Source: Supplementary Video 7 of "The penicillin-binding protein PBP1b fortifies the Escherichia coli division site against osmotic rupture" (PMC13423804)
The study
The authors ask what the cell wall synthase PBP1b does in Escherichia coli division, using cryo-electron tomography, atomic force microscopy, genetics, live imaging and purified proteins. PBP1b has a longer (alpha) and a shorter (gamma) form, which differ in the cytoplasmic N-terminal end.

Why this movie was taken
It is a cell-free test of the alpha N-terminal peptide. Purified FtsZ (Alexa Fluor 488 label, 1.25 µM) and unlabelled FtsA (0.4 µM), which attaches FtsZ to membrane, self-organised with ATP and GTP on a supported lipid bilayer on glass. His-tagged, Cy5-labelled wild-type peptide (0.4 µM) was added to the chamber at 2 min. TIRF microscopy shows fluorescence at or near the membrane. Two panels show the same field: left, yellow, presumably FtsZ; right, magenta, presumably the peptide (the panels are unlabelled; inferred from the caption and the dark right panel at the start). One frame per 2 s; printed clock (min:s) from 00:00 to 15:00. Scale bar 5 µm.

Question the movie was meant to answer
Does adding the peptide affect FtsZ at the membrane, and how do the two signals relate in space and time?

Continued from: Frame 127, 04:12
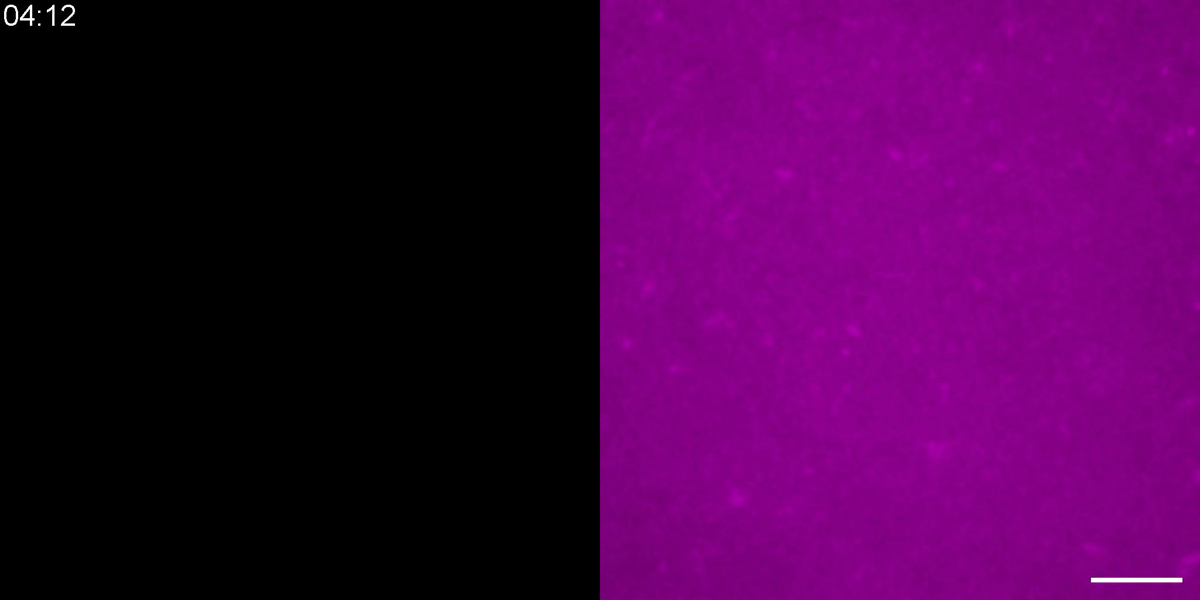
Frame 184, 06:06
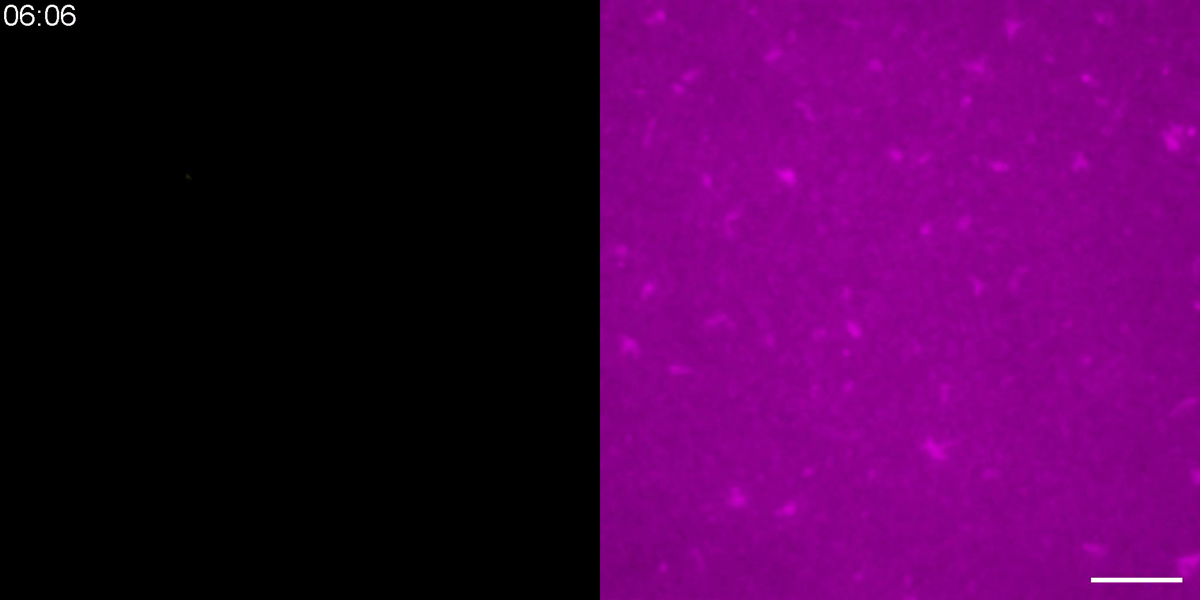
The peptide is steadily building immobile clusters at the membrane, and FtsZ begins to return to one of them. From 04:12 to 06:06, existing spots brighten in place, most noticeably by 04:50 and then gradually, while the surrounding glow hardly changes. Some become compact or short, irregular patches up to about a micron long, and others emerge from near background, so that about half as many again are detectable. Better focus could explain part of the early sharpening, but slow, unequal growth suggests peptide accumulating at fixed sites.

Just before 06:00 a very faint FtsZ point appears exactly where one of the brightest peptide clusters sits, and it brightens steadily to 06:06. This is the first hint that the two gather together, perhaps as FtsZ-peptide assemblies, with FtsA possibly included. It is a single site, and similarly bright clusters show no FtsZ, so chance remains possible. Bleed-through is less likely, because the peptide there was already nearly as bright before FtsZ appeared.

If real, it argues against a dead FtsZ channel. I should also soften my claim that these spots persist without FtsZ: amounts below the black cutoff could have been there throughout.

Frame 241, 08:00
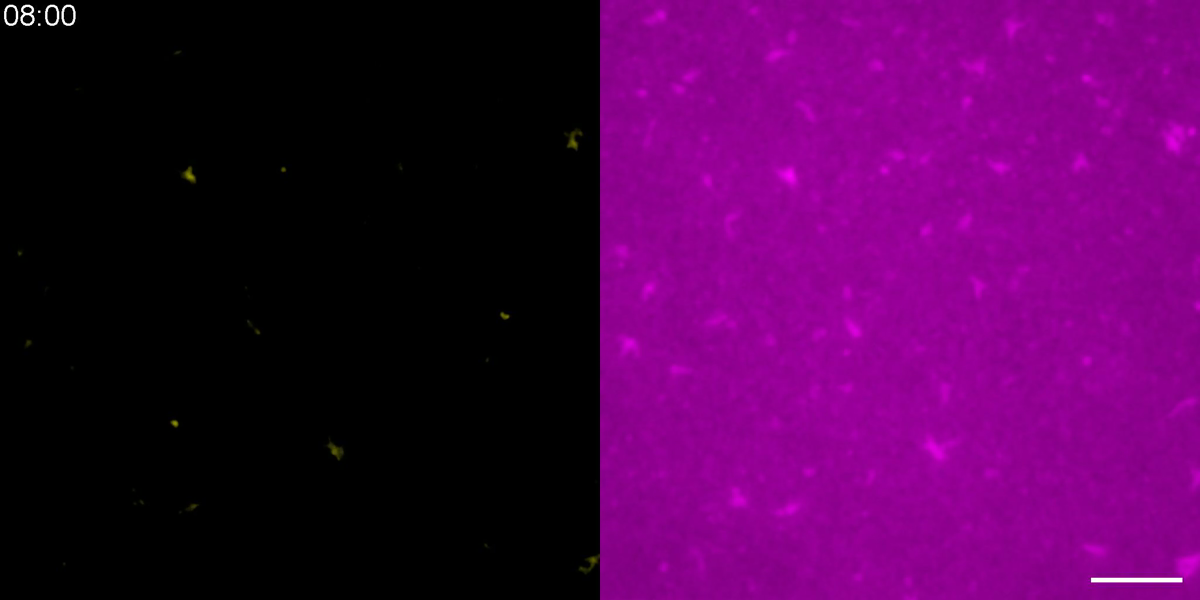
FtsZ is returning to the membrane as isolated assemblies, mostly at sites where peptide had already clustered. The first point persists and grows into an irregular patch. Further patches become visible one by one and brighten over tens of seconds, several repeating the outline of the peptide cluster beneath. This makes chance unlikely. Bleed-through also fits poorly, because FtsZ rises while these peptide clusters barely change and some bright clusters show none.

Three compact FtsZ points follow the opposite order. They appear within a few seconds at about 06:44, 07:34 and 07:44, where peptide was at or near background, and peptide then gathers on each of them gradually. The first has a clear peptide spot by about 07:10, while the other two have only weak ones by 08:00. They look like ready-made FtsZ particles landing from solution and then binding peptide.

Probably peptide clusters capture or nucleate FtsZ at most sites, perhaps with FtsA, though FtsZ hidden below the black cutoff may have been there earlier. At the compact points, FtsZ seems to recruit the peptide instead.

The dynamic mesh and rings have not returned; these fixed patches look more like co-assemblies or aggregates. My earlier suggestion of an FtsZ-channel fault is now unlikely.

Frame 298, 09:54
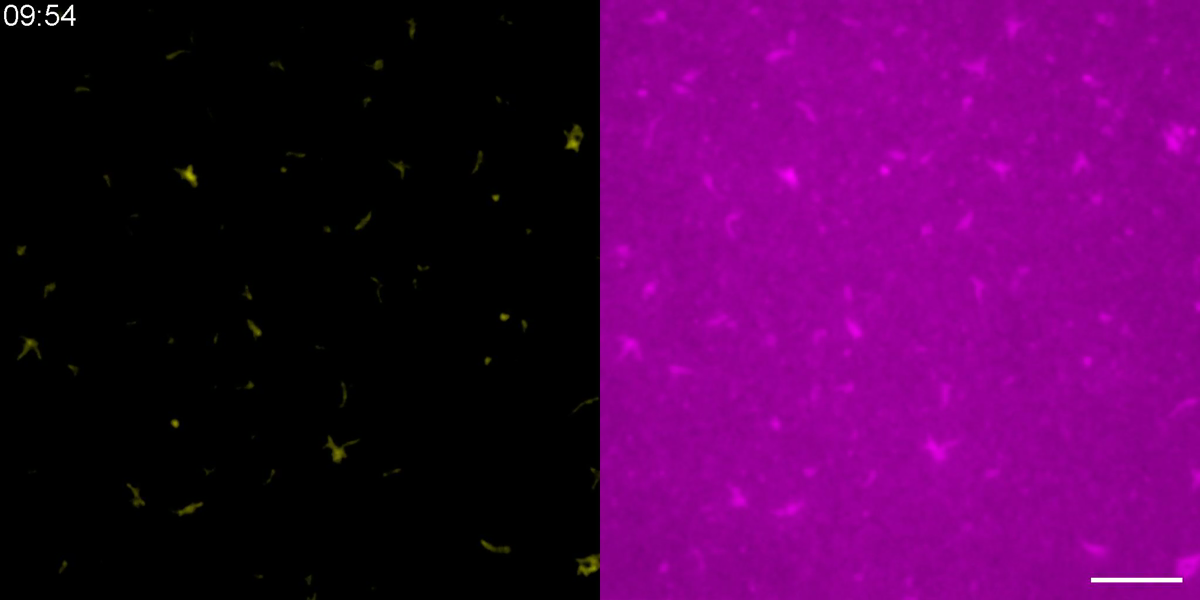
FtsZ is now accumulating at many peptide-marked sites at once, while most peptide clusters hardly change. Clearly visible FtsZ patches rise several-fold, to about fifty, mostly gradually between 08:20 and 09:54, and new ones repeatedly match the outline of peptide clusters already there. This strengthens the case that those clusters capture or nucleate FtsZ. Some, including a curved one, still show little or no clear FtsZ, so capture is uneven or below the display cutoff.

Several FtsZ patches gain thin arms or appear as short curved strips, which suggests bundled filaments more than shapeless aggregates. The arms may be growing outward, or filling in along peptide outlines and crossing the cutoff.

The three compact FtsZ points that arrived ahead of peptide keep collecting it: their peptide spots strengthen steadily through this interval, while FtsZ there levels off or starts to dim. Peptide can therefore join existing FtsZ, and co-assembly in either order fits best. These points stay compact and form no arms, so they may be a different kind of FtsZ particle from the strips. All the patches stay put, and no continuous mesh or rings return.

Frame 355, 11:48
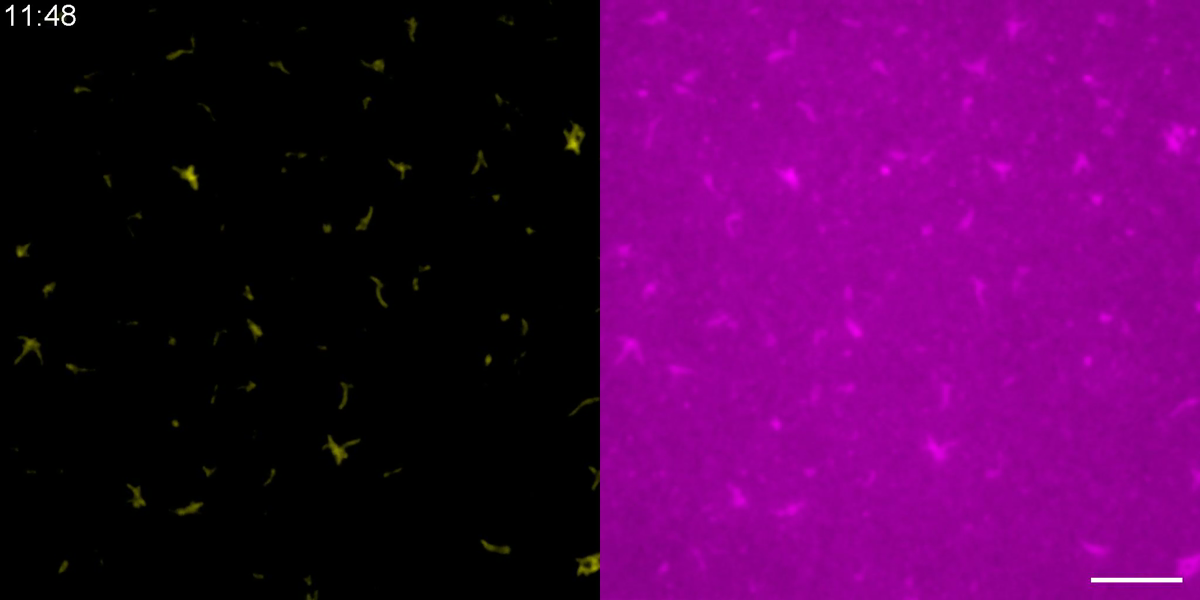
FtsZ is now enlarging its fixed assemblies more than founding new ones. Many patches brighten gradually between 09:54 and 11:48, and several spots or fragments become short curved strips: one broken trace joins into a wavy strip from about 10:32. This supports bundled filaments, although sections already present may simply have crossed the display cutoff. Most strips follow peptide outlines that change little, so FtsZ is probably binding or polymerising along an existing peptide-rich scaffold. At least one curved peptide cluster that seemed to lack FtsZ now carries a faint matching arc, so part of that unevenness was delayed or undetected recruitment.

Not every assembly gains FtsZ. The three compact points that arrived before their peptide dim by about a third, while their peptide goes on rising and neighbouring strips brighten. That makes uniform bleaching or focus drift an unlikely explanation. Peptide may be displacing FtsZ from these particles, or FtsZ may be leaving on its own. Energy transfer from the FtsZ dye to densely packed Cy5 could also dim it without any loss. No treadmilling, mesh or rings are visible, and the peptide's diffuse background stays high.

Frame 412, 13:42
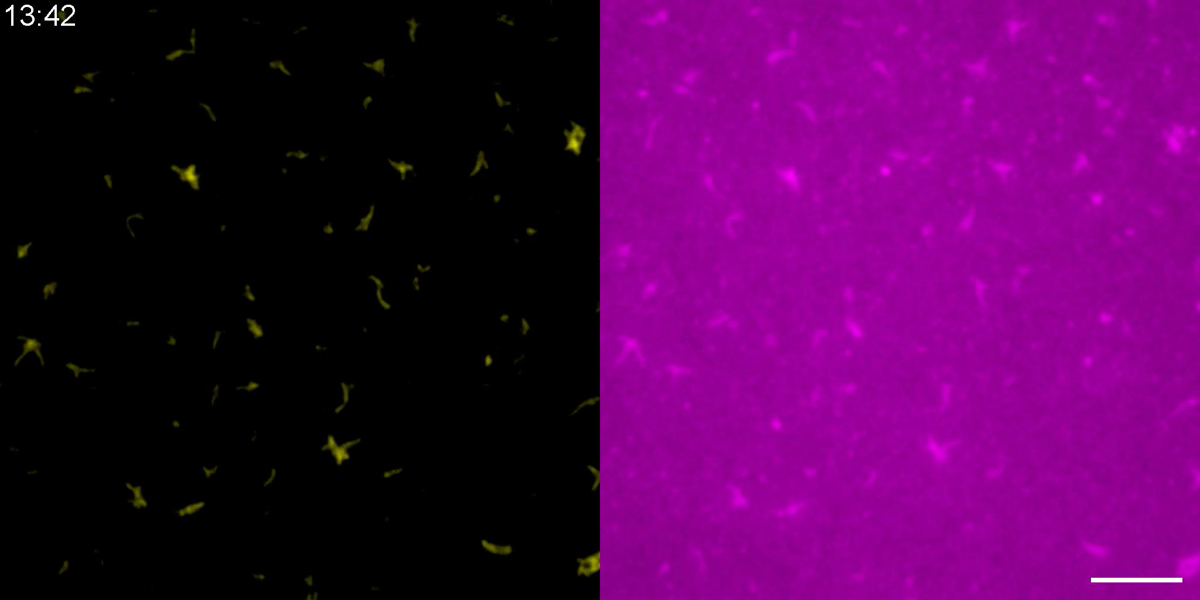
FtsZ is approaching a plateau in its fixed assemblies: the large star-shaped patches barely change and peptide clusters keep their outlines, while faint FtsZ strips gradually fill in. The clearest is a thin hook about 1 µm across, which comes into view along a peptide hook already present, and a broken trace elsewhere becomes more continuous.

This shape makes me less sure of the pre-existing peptide scaffold I favoured. Curved strips are typical of FtsZ bundles in other reconstitutions, and a short peptide alone would not obviously form them. Sparse FtsZ below the display cutoff may have shaped these sites earlier, with peptide decorating or cross-linking it.

Several compact FtsZ points continue to dim while their peptide spots persist, and one elongated peptide cluster still shows no FtsZ. FtsZ is therefore probably still redistributing, perhaps toward filamentous sites, though direct transfer cannot be seen. No mesh or rings return; exchange within the stationary strips cannot be judged.

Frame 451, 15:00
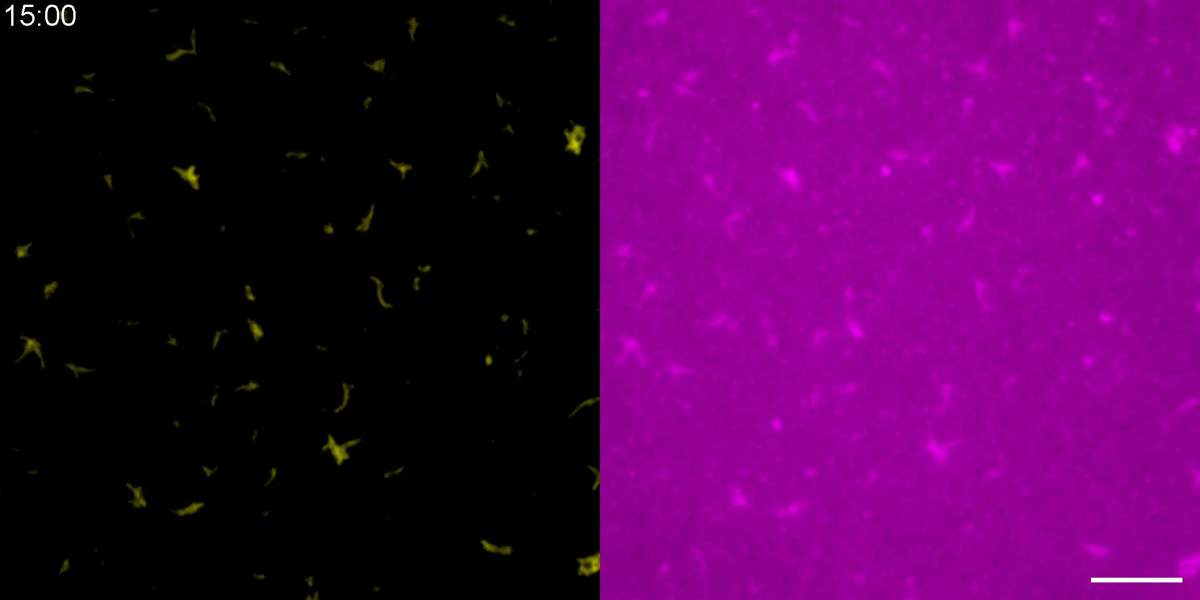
FtsZ has settled into a sparse, nearly steady set of assemblies with the peptide. The star-shaped patches and strips keep their positions, outlines and brightness, and almost every FtsZ patch lies on a matching peptide cluster, while about a quarter of peptide clusters carry no clear FtsZ. The thin hook also keeps its curved shape in both signals; its lower limb only flickers near the display cutoff. The assemblies therefore look immobile, which suggests stiff or firmly attached co-assemblies, although subunits could still exchange within them. The three compact FtsZ points go on fading while their peptide holds, so some slow loss of FtsZ or of its signal continues there.

Overall, the peptide bound along the FtsZ network within seconds, the dynamic mesh was then lost, and FtsZ returned over minutes only in scattered co-assemblies. This suggests that the peptide can associate with FtsZ or FtsZ-FtsA and alter their organisation. The companion movie with the R6E mutant peptide supports this: there the mesh persists to 15:00 and the peptide shows little of its pattern. Without an FtsA signal, the movie cannot identify the peptide's direct partner or say whether attachment, filaments or both were affected.

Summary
FtsZ polymerises with GTP, and FtsA anchors its filaments to the bilayer. Until 02:02 they formed a dense mesh of short curved bundles and small rings, remodelling within tens of seconds and slowly gaining FtsZ. From 02:04 to 02:08 the recording is blank, almost certainly during peptide addition, and at 02:10 it is blurred. By 02:14 the same bundles are back, displaced about 0.6 µm, and the peptide begins to copy their pattern. FtsZ then dimmed steeply, broke into fragments by 02:18 and fell below display level by about 02:30. The peptide kept the outline of the mesh until about 02:38, then lost most of it by 02:56. This was probably real release or disassembly, although sparse filaments could lie below the black cutoff.

From about 04:12 the peptide built up in stationary clusters. FtsZ reappeared on one of them just before 06:00, then at many from 08:20, forming patches, curved strips and star shapes that nearly levelled off by 13:42-15:00. No mesh or rings returned. The peptide may loosen FtsZ-FtsA attachment at first, then hold FtsZ in compact co-assemblies.

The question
Yes, with limits. In space, the peptide follows FtsZ twice: along the whole mesh at 02:14-02:18, and at 15:00, when nearly all FtsZ patches lie on matching peptide clusters. About a quarter of those clusters carry no clear FtsZ, and much peptide signal is diffuse. In time, peptide binds the mesh within seconds, FtsZ fades over the next 15 s, and peptide clusters usually precede FtsZ return by minutes, with three clear reversals.

The companion movie with the R6E mutant peptide is the useful control. It has the same kind of blank at addition, there at about 04:00, and its mesh first brightens, then persists to 15:00; the peptide makes spots but barely follows FtsZ. Pipetting, dilution and Cy5 alone are therefore unlikely to explain the loss. It is one movie of each kind, without a buffer-only chamber, and FtsA is unlabelled, so the peptide's direct partner is open.

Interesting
1. The peptide outlasts visible FtsZ in the pattern of the lost mesh by about 10 s at nearly full strength. It may sit on FtsA that stays on the bilayer, or on FtsZ too dim to display. Sure of the print, unsure of what holds it. Test with labelled FtsA and unclipped FtsZ images.

2. Most late FtsZ sites already had peptide by 06:06, and most spots seen at 02:18 later gain FtsZ. Those spots did not favour the brightest FtsZ fragments. They might seed FtsZ assembly or decorate FtsZ hidden below the cutoff. Moderately sure of the order, low confidence in seeding. Test with peptide on bilayers lacking FtsZ, FtsA or both, and with the His tag removed.

3. Three compact FtsZ points arrive abruptly from 06:44 to 07:44, gather peptide afterwards, then dim while strips elsewhere brighten. Peptide may displace FtsZ there, or crowded Cy5 may quench the FtsZ dye. Fairly sure of the opposite trends, unsure of the cause. Test by bleaching Cy5 at these points, by single-molecule tracking, and with a GTPase-deficient FtsZ.

